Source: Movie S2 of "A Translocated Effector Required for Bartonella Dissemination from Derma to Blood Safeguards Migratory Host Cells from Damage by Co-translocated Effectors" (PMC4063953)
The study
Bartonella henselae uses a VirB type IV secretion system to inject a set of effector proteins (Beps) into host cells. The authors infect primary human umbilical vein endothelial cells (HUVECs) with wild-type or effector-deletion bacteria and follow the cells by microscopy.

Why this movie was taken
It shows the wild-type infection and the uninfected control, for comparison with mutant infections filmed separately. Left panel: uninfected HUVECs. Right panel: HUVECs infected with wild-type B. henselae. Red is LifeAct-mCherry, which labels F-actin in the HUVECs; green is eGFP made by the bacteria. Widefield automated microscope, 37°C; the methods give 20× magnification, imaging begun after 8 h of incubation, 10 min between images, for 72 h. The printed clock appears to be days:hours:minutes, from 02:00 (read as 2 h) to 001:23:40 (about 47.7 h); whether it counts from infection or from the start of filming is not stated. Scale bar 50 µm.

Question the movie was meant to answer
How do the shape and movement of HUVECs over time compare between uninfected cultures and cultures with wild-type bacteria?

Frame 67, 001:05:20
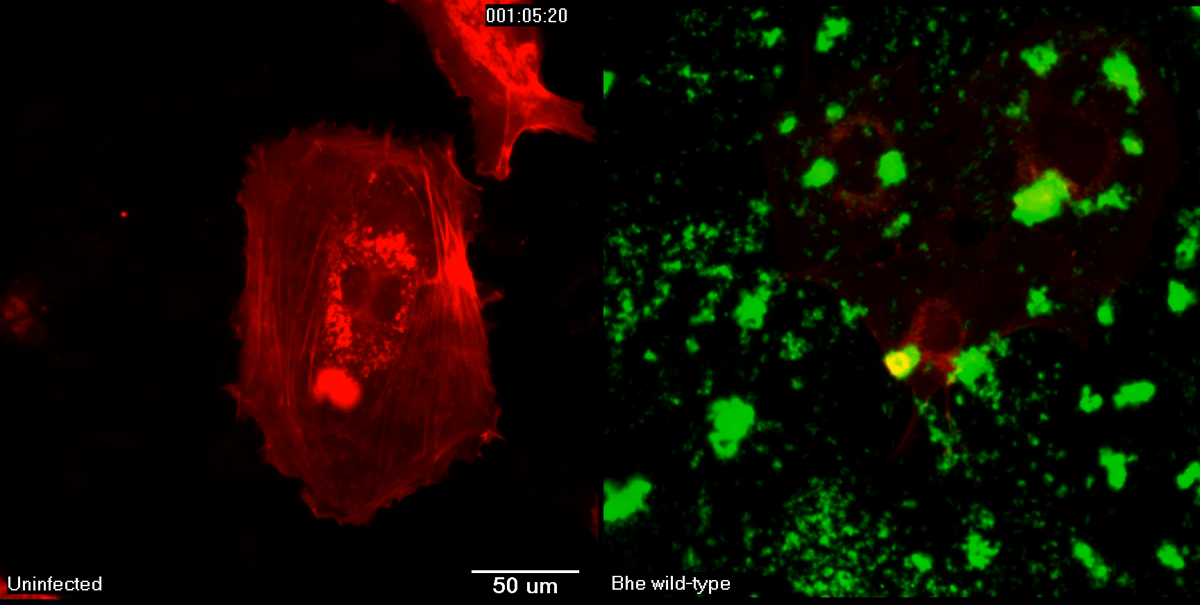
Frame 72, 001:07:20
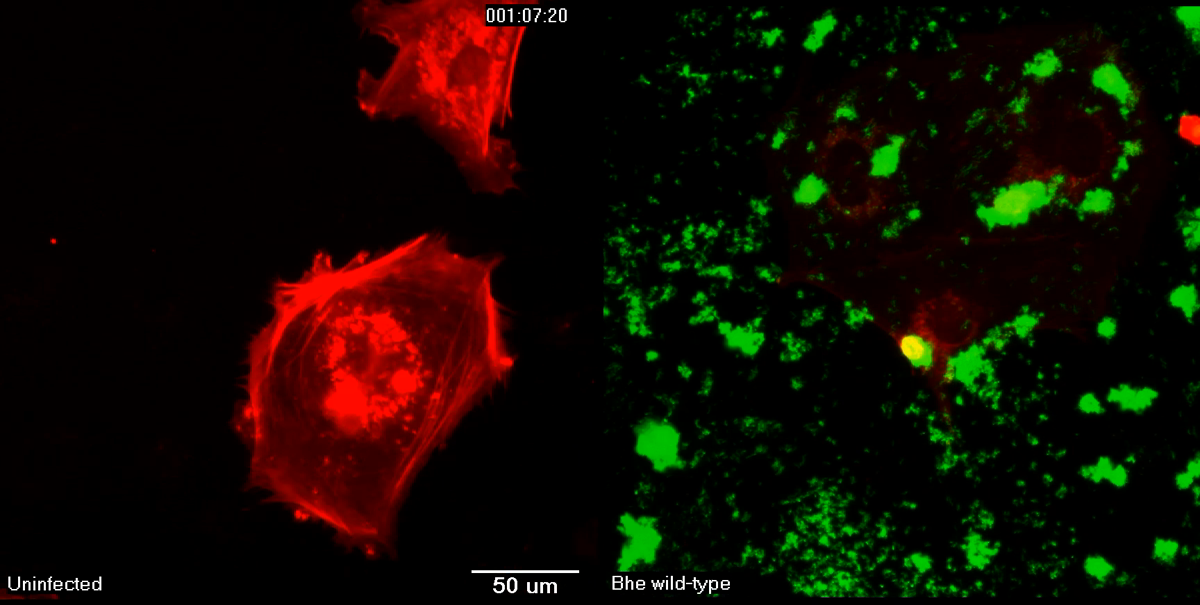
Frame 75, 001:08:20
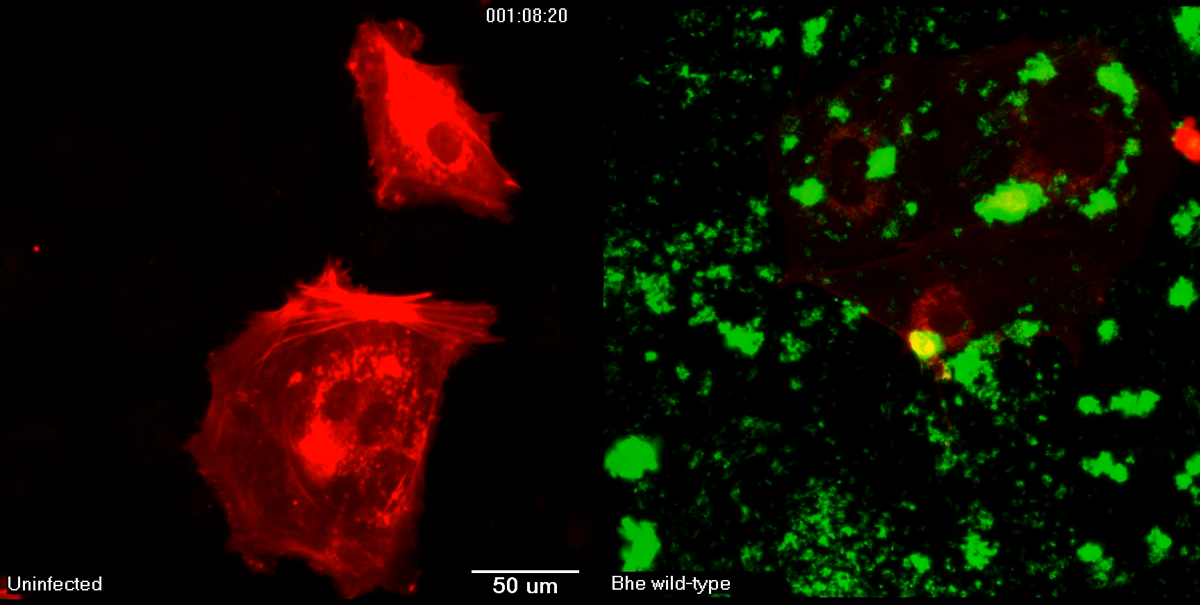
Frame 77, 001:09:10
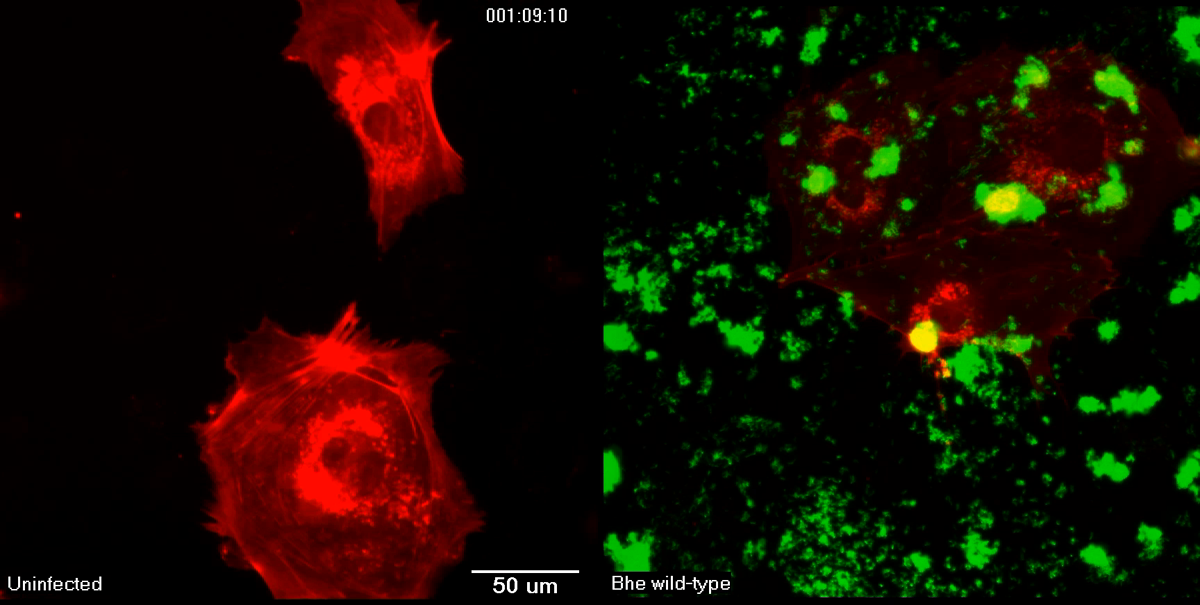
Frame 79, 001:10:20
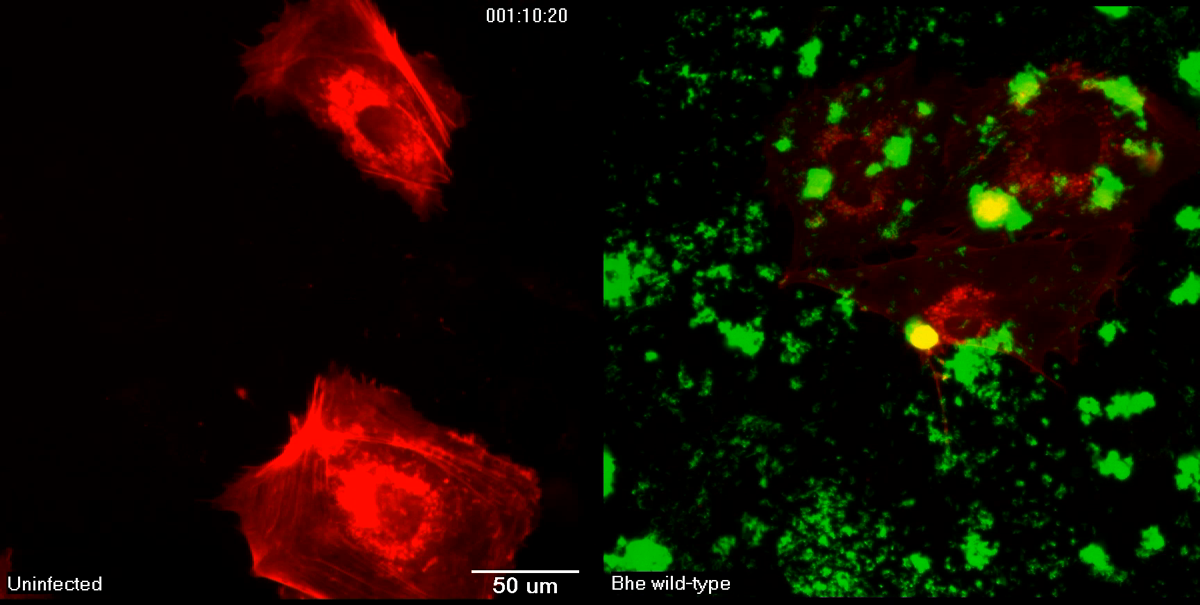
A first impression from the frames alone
A crawling endothelial cell appears to take in a rounded neighbour and break it down beside its nuclei. Seen: the small cell that rounded up at 06:50 sits at the central cell's margin until about 02:10 on day 1. It then becomes two-lobed by 03:30, lies against the perinuclear puncta by 05:20, and is blurred and less distinct by 06:30. Several coarse bright blobs surround the nuclei by 07:20, a large bright mass persists until about 15:00, and finer puncta are back by 23:40. Inference: this sequence of edge capture, inward movement, splitting and dispersal resembles engulfment and digestion of a dying cell by an endothelial cell that keeps migrating. It occurs without bacteria, so it could also be a host baseline for the inward movement of bacterial aggregates. Limits: widefield cannot separate 'inside' from 'underneath or on top', and the cell also shortens and brightens overall at about 07:20, which could enhance the perinuclear signal.

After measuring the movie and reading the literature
Endothelial cell draws in a rounded neighbour
In one case, in a culture without bacteria, a crawling human endothelial cell picked up a small rounded cell or cell remnant at its edge and carried it inward to its nuclei over about four hours; whether the remnant was swallowed or rode on top, and whether it was digested, the film cannot show.

The tests that would prove engulfment or digestion (z-stack, surface label, death and lysosome markers, unclipped signal) do not exist for this film. What can be said rests on one cell.

In the uninfected panel, a small spread cell or fragment rounds up between 06:30 and 06:50 and stays as a bright ball about 16 µm across. A large binucleate cell brushes it for hours. On day 1, from 02:30 to 05:20, the ball moves about 37 µm inward while the nearby cell edge advances about 18 µm the other way. It turns two-lobed and its rim blurs as it leaves the edge. By 06:30-06:50 it lies among the perinuclear puncta, 25-30 µm from the mid-point between the nuclei. This part of the observation is confirmed: the cell transported the body and did not merely spread over stuck debris.

Transport is not uptake. Of four carry episodes followed, three ended with the body shed. In the same panel another body lay near a nucleus and was then left on the dish. In Movie S6, without bacteria, a piece was released at a cell edge, and a two-lobed body then moved from the edge into a second cell, stayed about five hours, returned to the edge and was gone. That last ride copies the entry seen here. I had first read it as a repeat of uptake with dispersal into spots; most of the spots appear after the body has left, so I withdraw that. Only the reported body was not seen to leave, and its cell was partly out of view for hours. I put engulfment at about 55% and surface riding at about 40%.

Digestion is weaker still, about 25%. The coarse bright blobs appear as the cell shrinks by about 30% in area with almost unchanged total displayed red. The clipped mass near the nuclei then exceeds the body several-fold, so most of it must be the host's own puncta in a thicker cell. Fine puncta are back later, but they were present before.

In the parts of the source paper read, and Figs 1, 4, 7 and S3, nothing reports uptake of cell remnants. Fig 7C shows the S6 field before the ride. The process itself is known: HUVECs take up dead HUVECs, 5.1% cell-in-cell structures against 0.3% in controls. What is left as new is the time course of one unproven case. The proposed host baseline for bacterial aggregates is untested.

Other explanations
1. Surface riding: stuck to the top and carried by cortical flow (about 40%, raised after the check). For: 3 of 4 carry episodes ended in release (main body B; S6 frames 70-76; S6 frames 85-106), and a 16 µm body blurred out of focus fits a position on top. Against: no shedding seen for the main body, though the cell was partly out of field for hours.
2. Pinned under the cell (about 3%): it moves in the fixed image frame opposite to the advancing edge.
3. Fusion of a living fragment back into the cell (about 2%): it had been round for some 19 h.
4. For the later part only: brightening and 'dispersal' are cell thickening, clipping and pile-up of the host's own puncta (about 75% for most of the signal at 07:20-15:00), from area and total red. Does not explain frames 60-71.
5. Splice, drift or rescaling: unlikely. The clock runs forward with 10-40 min steps in the frames read; left-panel mean and background are steady over frames 58-75.

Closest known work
PMC6695441 (opened), nearest: viable HUVECs take in heat-killed HUVECs, cell-in-cell structures 5.1% against 0.3% in viable-viable controls; 21 of 21 normal cell lines positive. Same: cell type, homotypic, no bacteria. Differs: added dead cells in two colours; no tracking of one spontaneous event in a crawling cell in what I read. Left as new: only the time course of one unproven case.
PMC6796833 (opened, passages): NIH3T3 cells engulf apoptotic, necroptotic and pyroptotic peers. Same principle, other cell type.
PMC4859537 (opened, abstract passage): states that endothelial cells can internalise fibrin clots and apoptotic debris; shows phagocytosis-like uptake of Listeria by HUVECs.
PMC5712531 (search result only): endothelial cells listed as non-professional phagocytes.
PMC3197191 (search result only): Bartonella aggregates enter through effector-driven invasomes, a different route.

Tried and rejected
S6 as a repeat of uptake and dispersal: rejected on a closer look. The body is shed at frames 105-106 and most of the spot increase (about 10 to 35-50 by fixed window) comes after frame 110, so it may be the cell's own GFP-BepE or small pieces left behind. Spot count per cell with the bright neighbour as control: inconclusive, the segmentation mixed the two cells; by eye the neighbour shows few spots. Integrated red as digestion assay: rejected, body clipped and only about 4% of cell signal. Clipped perinuclear mass as remnant size: rejected. Edge blur as proof of being inside: not decisive in widefield. Body B (frames 1-35) as second uptake: rejected, shed. Bright spots in S1 and S3: mainly fixed actin-rich foci, not counted. First blur script failed, redone in a check. Link to inward movement of bacterial aggregates: no evidence.

